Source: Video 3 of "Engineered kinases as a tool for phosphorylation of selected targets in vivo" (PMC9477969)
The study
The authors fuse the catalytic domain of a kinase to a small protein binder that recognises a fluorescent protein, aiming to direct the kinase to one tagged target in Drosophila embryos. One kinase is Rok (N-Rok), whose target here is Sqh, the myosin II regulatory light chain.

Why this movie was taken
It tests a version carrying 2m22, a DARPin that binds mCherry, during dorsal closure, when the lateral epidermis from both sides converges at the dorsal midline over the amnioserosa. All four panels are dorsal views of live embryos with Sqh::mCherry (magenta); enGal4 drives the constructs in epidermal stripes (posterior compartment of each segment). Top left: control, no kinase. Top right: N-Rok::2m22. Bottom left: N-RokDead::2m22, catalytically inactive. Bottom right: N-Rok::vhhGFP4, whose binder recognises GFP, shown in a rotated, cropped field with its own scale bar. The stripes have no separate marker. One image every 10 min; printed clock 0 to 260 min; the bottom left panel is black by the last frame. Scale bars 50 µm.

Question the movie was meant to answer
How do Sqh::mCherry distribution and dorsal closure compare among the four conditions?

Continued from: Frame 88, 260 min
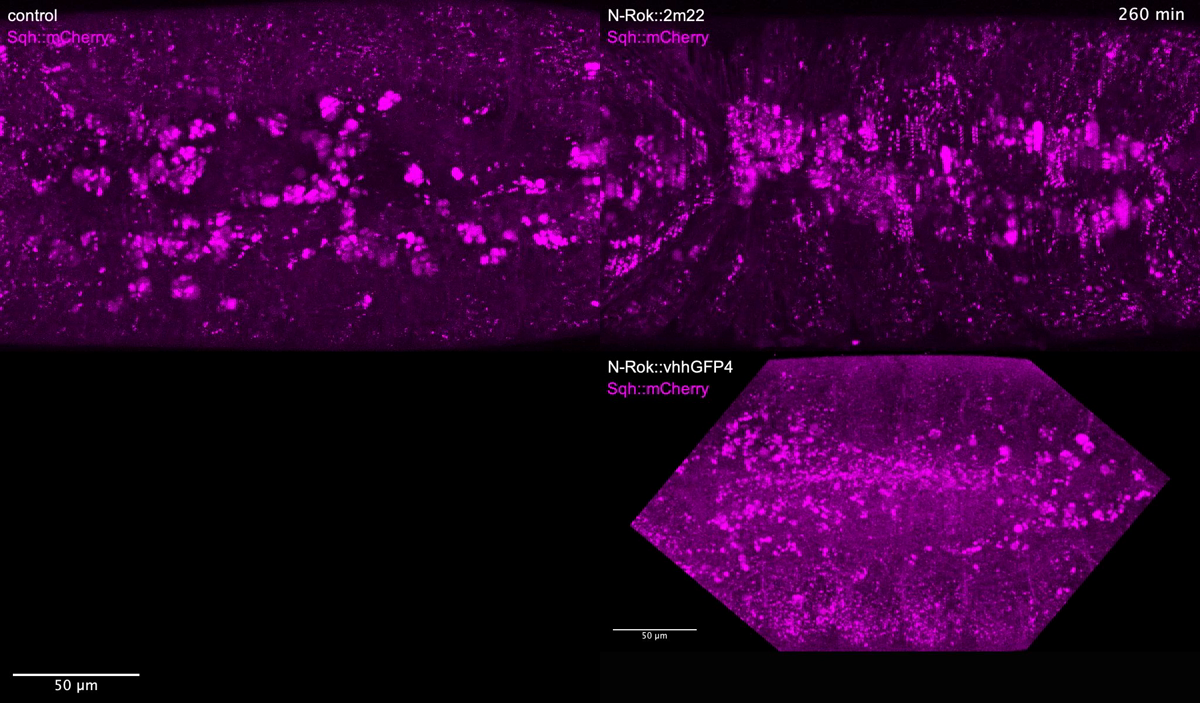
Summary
Dorsal closure joins the two flanks of epidermis over the shrinking amnioserosa. Normally, amnioserosa contraction, leading-edge cable tension and zippering from the corners cooperate, all drawing on myosin II. At 0 min all four embryos are open, and N-Rok::2m22 already gathers Sqh into segmentally spaced clusters along one front. By 40–80 min clusters mark both fronts, which are notched there while the epidermis between them bulges forward in lobes. Closure nevertheless continues, probably because the amnioserosa still pulls. From about 90 min the amnioserosa parts from the epidermis at the presumed anterior end, and by 150 min its tip has drawn back about 25 µm, leaving the edge cable hanging free. Narrowing then nearly stalls (160–180 min), the patch breaks up after about 210, and the epidermis at that end gathers into a radial pucker (250–260 min). The dead-kinase embryo seals by about 150 min; the control stops narrowing near 120, so it may seal earlier. The vhhGFP4 embryo narrows smoothly, nearly closes by 220 min and appears closed at 260. Contraction in the stripes probably holds back the flanks and overloads their link to the amnioserosa.

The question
The movie answers this partly: clearly for Sqh pattern and front shape, less so for closure outcome. Only N-Rok::2m22 assembles strong, persistent Sqh clusters and rows in the epidermis, with scalloped fronts (0, 80, 160 min). Control, dead kinase and vhhGFP4 keep smooth fronts and show at most faint bands or dots (80 min), so the deformation needs both kinase activity and the mCherry binder. Those three appear to close in an orderly way, whereas N-Rok::2m22 loses its amnioserosa attachment at one end, stalls and finishes puckered (160, 180, 260 min). Its final closure is unresolved. One embryo per condition, unequal starting stages and unmarked stripes limit timing comparisons, and Sqh phosphorylation is not measured. A light-recruited Rok acting on tagged Sqh in the same stripes gives foci that stain for phospho-Sqh, cable invaginations, delayed closure and mispaired segments (PMC12135000), which supports this reading.

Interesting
1. Sqh in the N-Rok::2m22 stripes forms discrete dots in partly paired rows (160 min), rather than a uniform cortical increase. Myosin may concentrate at junctions or stripe borders. The pattern is clear, its location uncertain. Imaging E-cadherin, a stripe marker and phospho-Sqh together would test this.

2. The N-Rok::2m22 opening narrows at a near-normal pace until about 80 min, then its amnioserosa separates from the fronts (90–150 min) before narrowing stalls. Activating Rho in engrailed strips keeps those cells from elongating (PMC9148979), so the amnioserosa may pull on an edge that cannot yield until the attachment fails. Confidence is fairly high that the sheet separates, low for the cause. Membrane and integrin or cadherin markers in z-stacks, and laser cuts of stripes or amnioserosa before 90 min, in several embryos, would test this.

3. Large bright clumps flank the midline in every embryo, appear before closure (80 min) and remain after the control closes (180, 260 min). Sister Sqh::GFP embryos show no comparable clumps in GFP, so they may hold mCherry that survives in acidic compartments, or be autofluorescent. Pericardial cells, macrophages or other internal tissue remain possible. Cell-type markers, plus an embryo lacking mCherry, would help.

